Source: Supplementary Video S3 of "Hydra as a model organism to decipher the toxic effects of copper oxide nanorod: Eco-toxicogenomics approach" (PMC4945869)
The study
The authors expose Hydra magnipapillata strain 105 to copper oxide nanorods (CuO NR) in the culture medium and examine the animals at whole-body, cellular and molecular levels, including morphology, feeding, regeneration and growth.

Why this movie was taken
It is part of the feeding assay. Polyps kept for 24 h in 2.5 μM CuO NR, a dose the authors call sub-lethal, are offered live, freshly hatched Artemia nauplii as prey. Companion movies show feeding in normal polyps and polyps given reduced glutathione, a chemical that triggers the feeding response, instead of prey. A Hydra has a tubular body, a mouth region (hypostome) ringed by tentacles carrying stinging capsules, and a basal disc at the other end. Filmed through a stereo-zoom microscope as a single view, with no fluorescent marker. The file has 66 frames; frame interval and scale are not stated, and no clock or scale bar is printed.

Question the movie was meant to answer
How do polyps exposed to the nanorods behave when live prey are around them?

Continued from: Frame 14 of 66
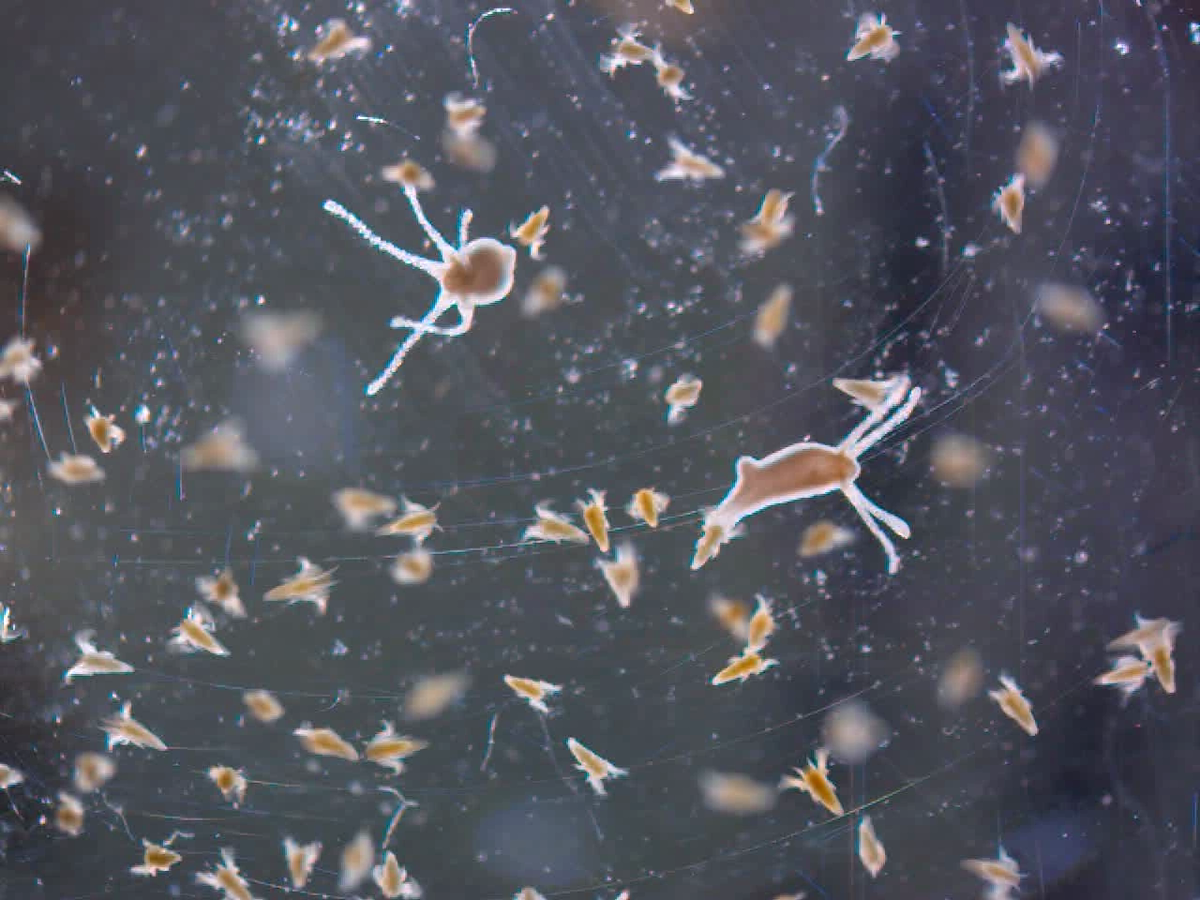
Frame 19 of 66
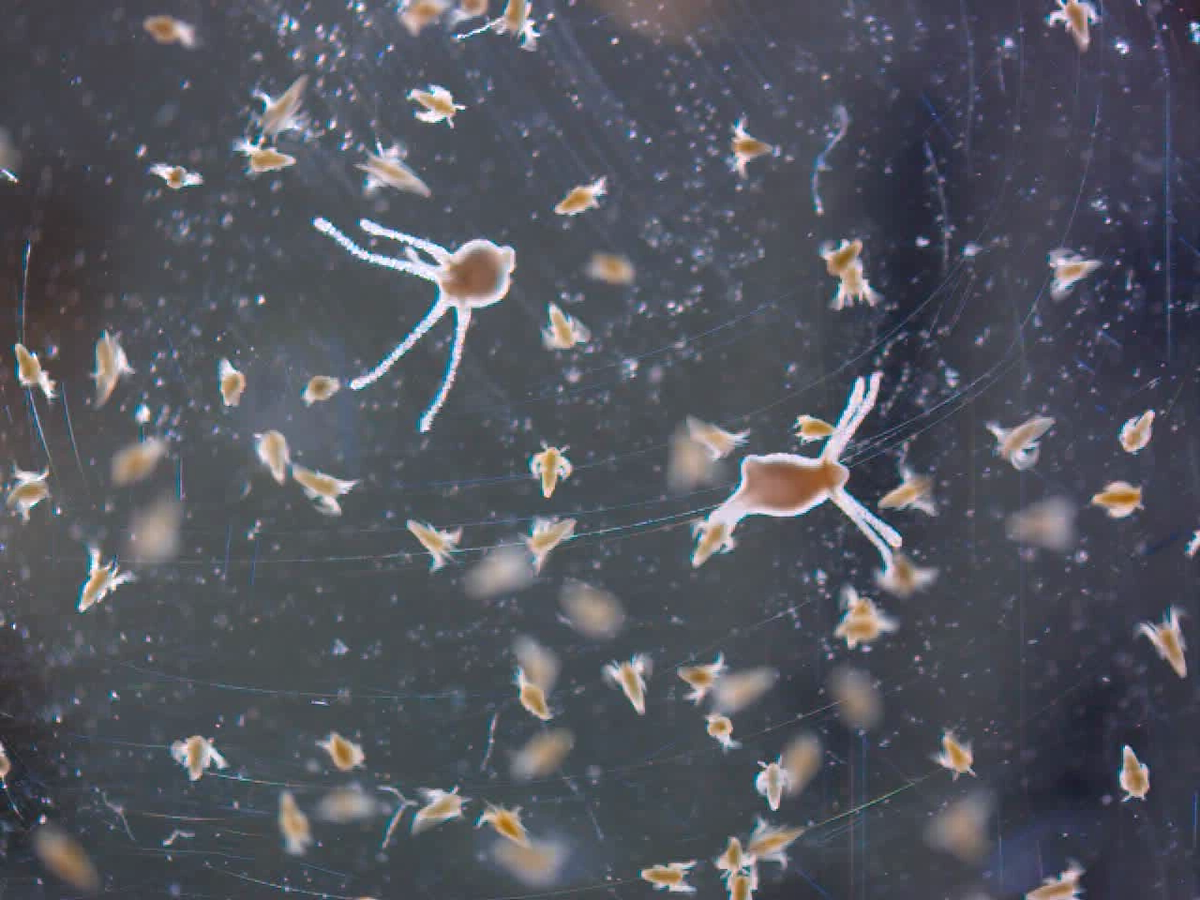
The exposed polyps still do not hold prey on their tentacles, despite the denser supply. The larva at the longer polyp's upper tentacle tip is not kept: larvae shift along and past that tentacle group from frame to frame, and the group is briefly bare. This weakens my earlier suggestion that a tentacle was retaining prey. The basal disc, by contrast, keeps a nauplius beside it throughout, probably stuck in adhesive mucus. Its appendages seem to change posture, so it may still be alive and unparalysed.

The longer polyp's column shortens modestly and becomes rounder while its foot stays put, so its ectodermal muscle probably contracts. Its tentacles stay straight.

The shorter polyp uncrosses its bent lower tentacle, which straightens as an upper one swings toward its neighbour. Larvae overlapping its tentacles are gone a frame later. Movement therefore persists, making complete muscle failure unlikely; weak stinging, poor chemical sensing or poor nervous coordination remain possible, since no tentacle curls toward either mouth.

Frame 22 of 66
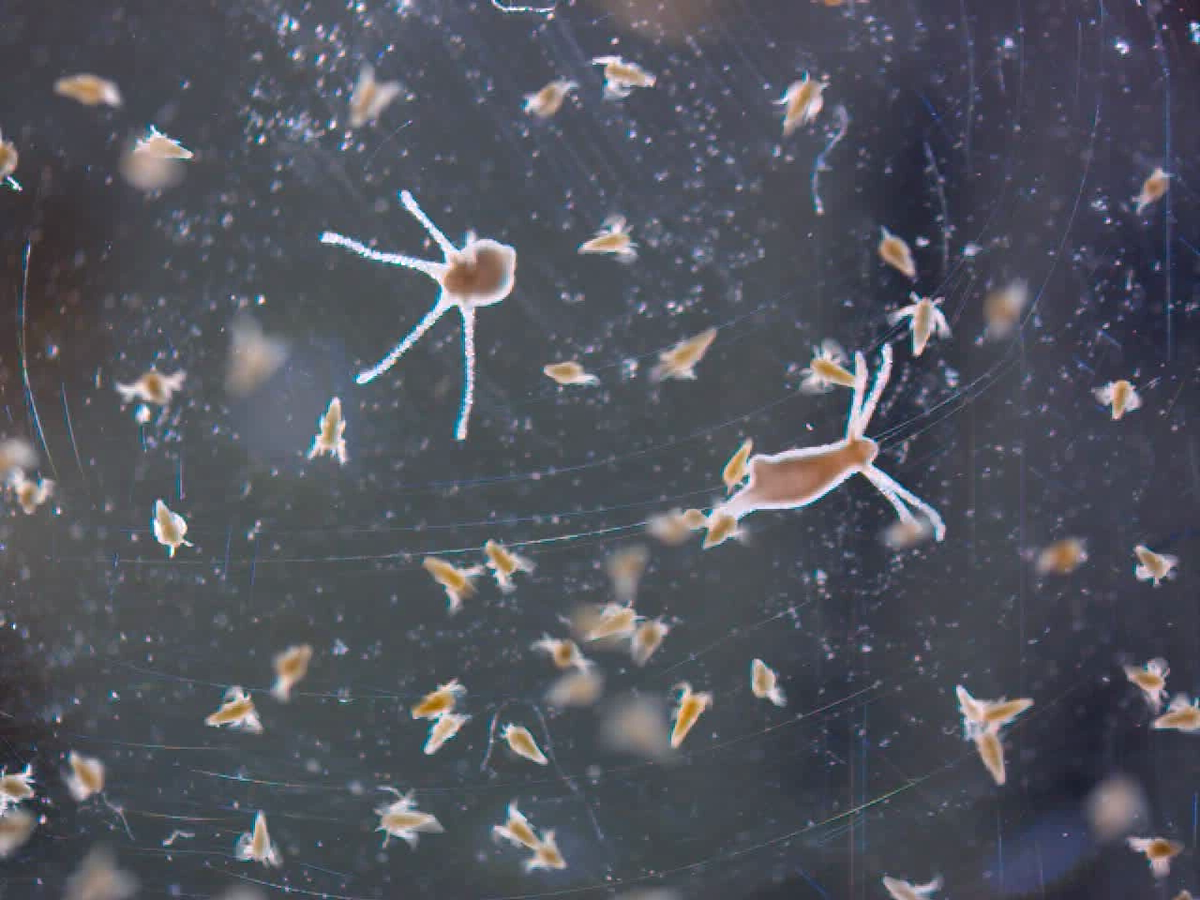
Both polyps go on changing shape with their own muscle while the prey around them go uncaught. The shorter polyp slowly lengthens, then abruptly draws its head back toward its stationary foot. This pattern fits slow endodermal extension followed by a quick ectodermal contraction, and it happens spontaneously in healthy Hydra. As it contracts, one upper tentacle swings away from its neighbour, the opposite of a feeding curl. The longer polyp reverses its earlier shortening and becomes slimmer. Both feet hold their places through these changes, so the basal discs anchor the animals firmly while their muscle works.

Larvae overlapping tentacles of both animals are soon gone. A new one touches the longer polyp's upper tentacle only at the end. Its foot still keeps its nauplius, and others gather beside it and along the lower column, by chance or perhaps held by mucus. Working muscle with no feeding curl points toward stinging, sensing or coordination as the weak link, but cannot separate them.

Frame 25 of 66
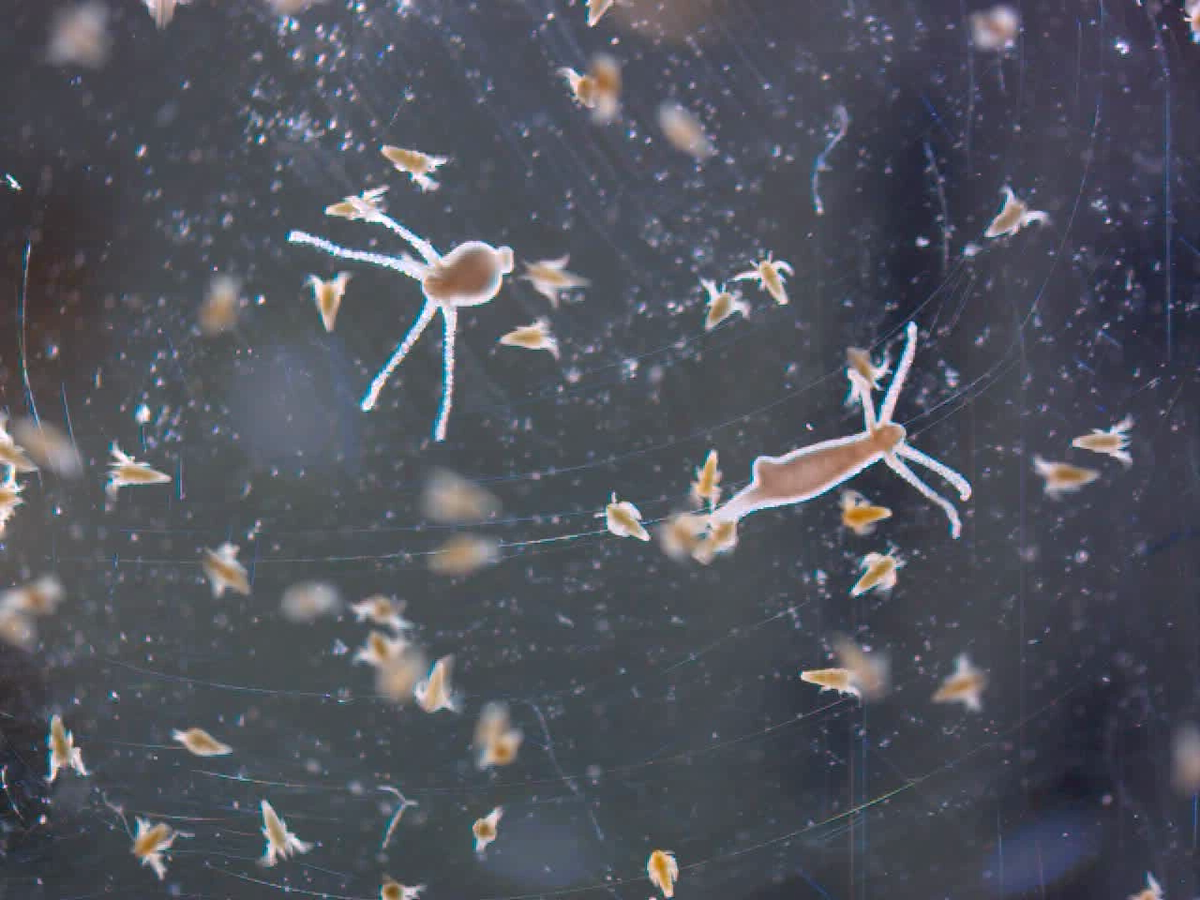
The shorter polyp is extending again after its last contraction. Its head and splayed tentacles move gradually away from the stationary foot, which now shows as a distinct knob behind a slimmer column. Circular endodermal fibres are probably squeezing the tube longer as the ectodermal fibres relax, completing the contract-and-extend rhythm also seen in healthy Hydra. The longer polyp lengthens and slims too, and its paired tentacles fan apart, so motor activity is not pointed toward feeding.

Prey contact still leads nowhere. The larvae at the longer polyp's upper tentacle and at one of the shorter polyp's lower tentacles are both gone a frame later. Each animal ends with a new larva over an upper tentacle tip, too recent to judge.

Around the longer polyp's foot, one nauplius remains and at least one neighbour lingers, turning with its appendages spread. This fits live larvae snagged in basal mucus rather than paralysed by stinging, though chance crowding is possible.

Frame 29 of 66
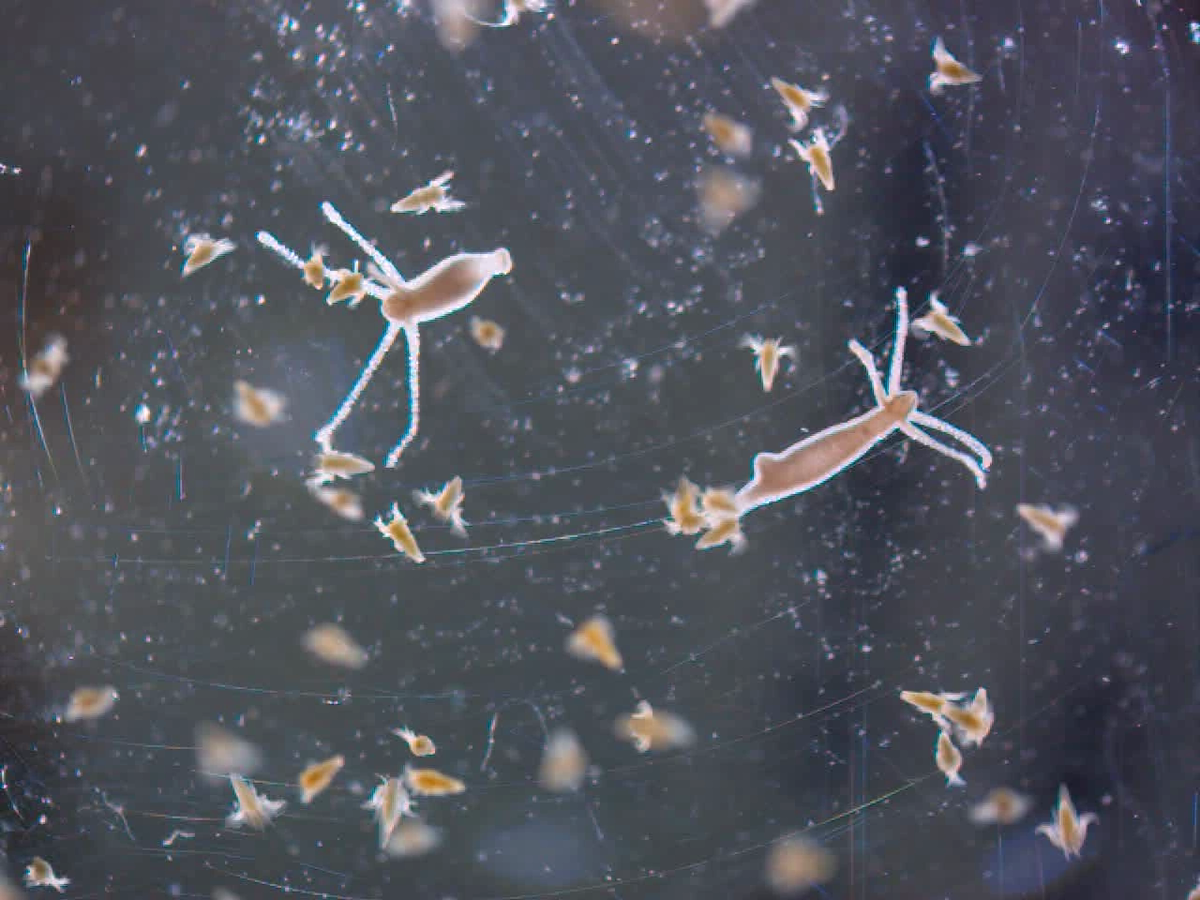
The shorter polyp keeps lengthening while prey reaches its tentacles without being kept. Its head moves steadily away from the anchored foot and the rounded column becomes a slim spindle, so the endodermal squeeze seen earlier continues, without a quick contraction to interrupt it. The longer polyp also lengthens slightly and swings its head, so both animals' muscle still works.

The larvae that had just touched an upper tentacle on each animal are gone by the next frame. Another meets a lower tentacle tip of the shorter polyp and leaves that tip bare, before a different or returning larva arrives there. Two nauplii now lie along one upper tentacle, one close to the mouth, but they are too recent to call captured. No tentacle bends inward, even with prey this near the hypostome, which fits poor stinging or prey sensing, though overlap at different depths remains possible.

At the longer polyp's foot, a small cluster of nauplii gathers, changing arrangement from frame to frame. Some are probably snagged in basal mucus while others come and go.

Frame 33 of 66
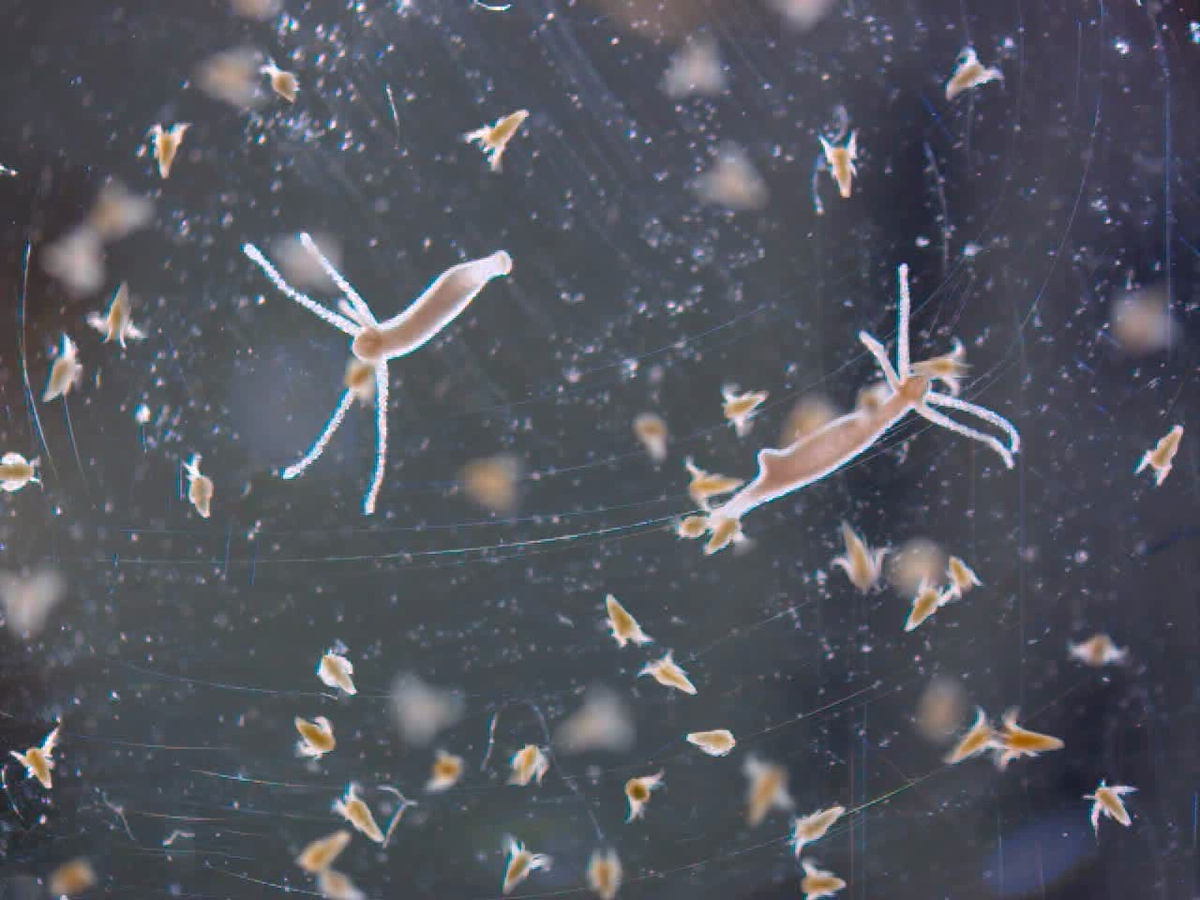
The shorter polyp keeps extending while fresh prey passes its tentacles without being held. Its head moves further from the fixed foot and the column slims, with no fast contraction breaking in, so the endodermal squeeze probably continues. Its tentacles stay straight and splayed.

The two nauplii that lay along its upper tentacle are gone in the next frame, so even the one near the mouth was not captured. Several larvae then crowd the upper tentacles and two overlap the lower ones; each group clears within a frame. The larva now by the lower tentacle bases is blurred while the tentacles are sharp, so it probably lies at another depth and some overlaps are not real contacts. Even so, such repeated loss favours weak stinging or retention over bad luck.

The longer polyp also lengthens slightly, and larvae at its upper tentacles do not stay in place. One now lies beside its head, too recent to judge. Its foot still keeps a shifting cluster, consistent with snagging in basal mucus.

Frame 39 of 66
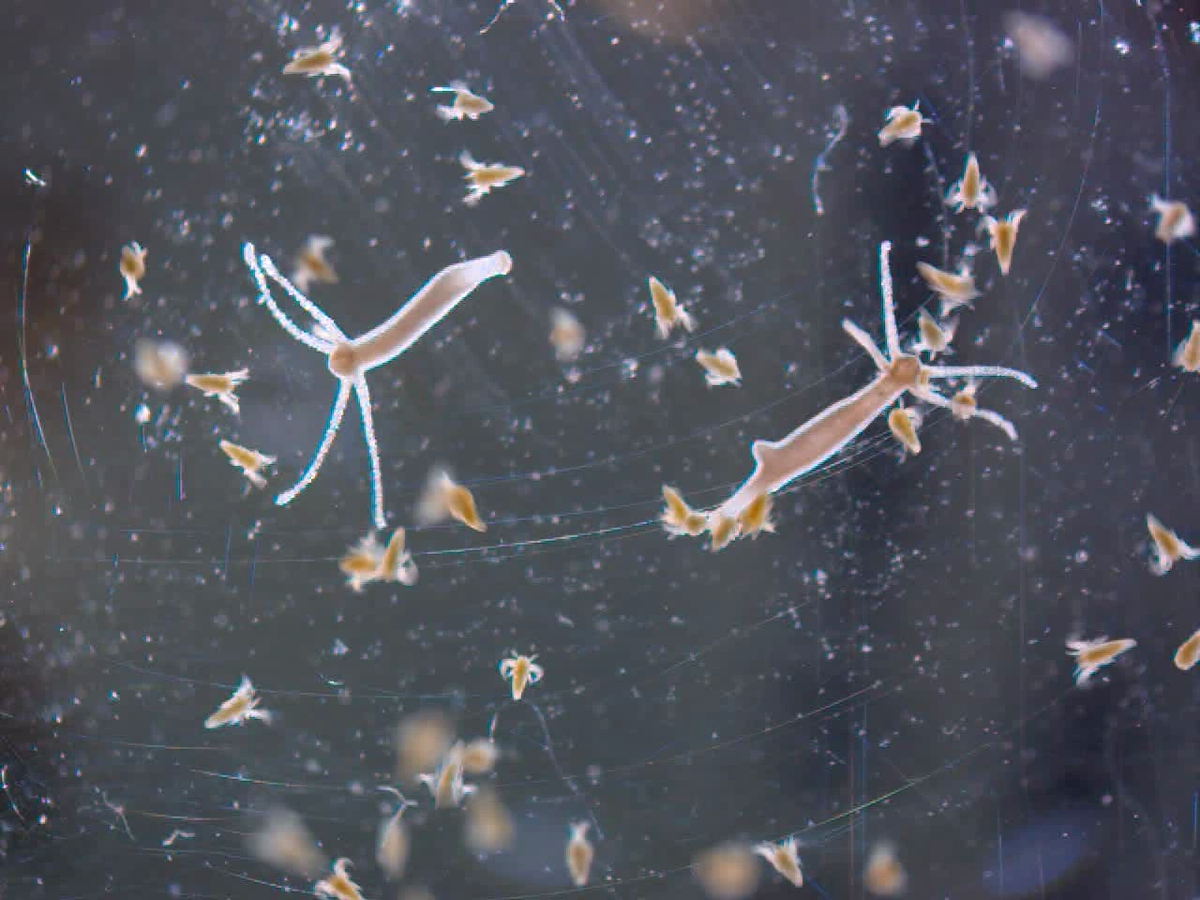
The shorter polyp keeps stretching, with its head moving steadily away from the fixed foot and the column slimming, so the slow endodermal squeeze probably goes on. Its two upper tentacles gradually draw together and bow, their tips nearly meeting. This shows that the tentacles can still bend, but they bend toward each other rather than the mouth. The larva at its lower tentacle bases is gone at once, and few others clearly touch its tentacles, so this interval is a weak test of its stinging.

The longer polyp is tested harder: larvae come and go around its head without staying, including the one beside it earlier. Several now crowd the hypostome and one overlaps a tentacle, too recent to call captured. The paired tentacles spread apart, the opposite of a feeding curl.

A nauplius reaches the shorter polyp's basal disc, lingers nearby and leaves, whereas the cluster at the longer polyp's foot persists. Mucus snagging is therefore not inevitable, and some clustering may be chance.

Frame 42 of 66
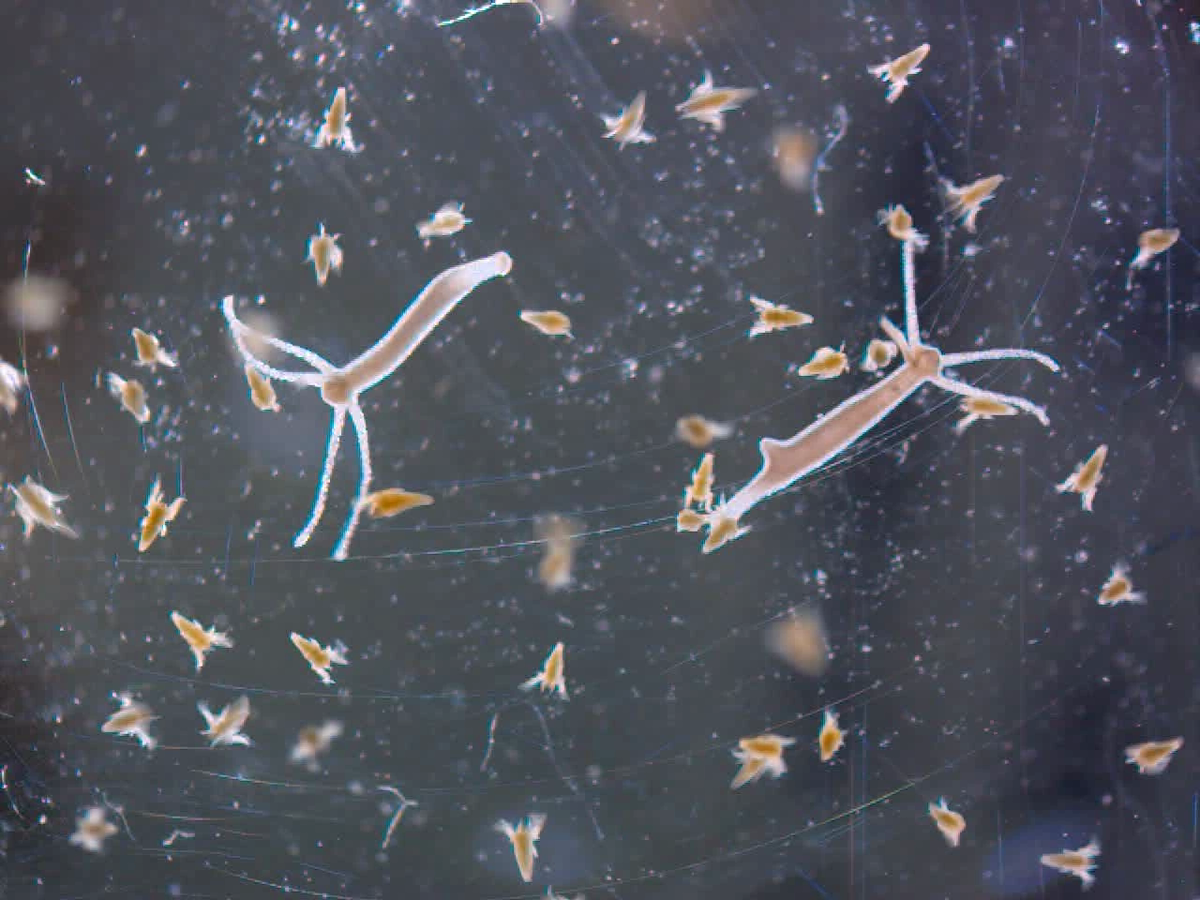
Both polyps go on lengthening from fixed feet as their columns slim, so the slow endodermal squeeze probably continues. The shorter polyp's upper tentacles bow further and nearly close a loop at their tips, while the lower pair draws closer together. These tentacles clearly bend, but not toward the mouth.

The shorter polyp now shows its best hints of retention. A larva crosses one lower tentacle, and a larva of the same deep colour remains there in the next frame, turned around, its front end against a bend in the tentacle. It no longer spreads its swimming appendages as the free larvae around it do, so it may be stung; its turning could be residual struggling or passive swinging on a tether. Another larva stays close to an upper tentacle across several frames. If these are the same individuals, a few capsules may still fire and tether prey, though replacement is possible. A larva at the other lower tentacle's tip leaves at once.

The larvae crowding the longer polyp's hypostome also disperse without a feeding curl. New ones reach its upper and lower tentacles, too recent to judge, while its foot keeps a changing cluster.

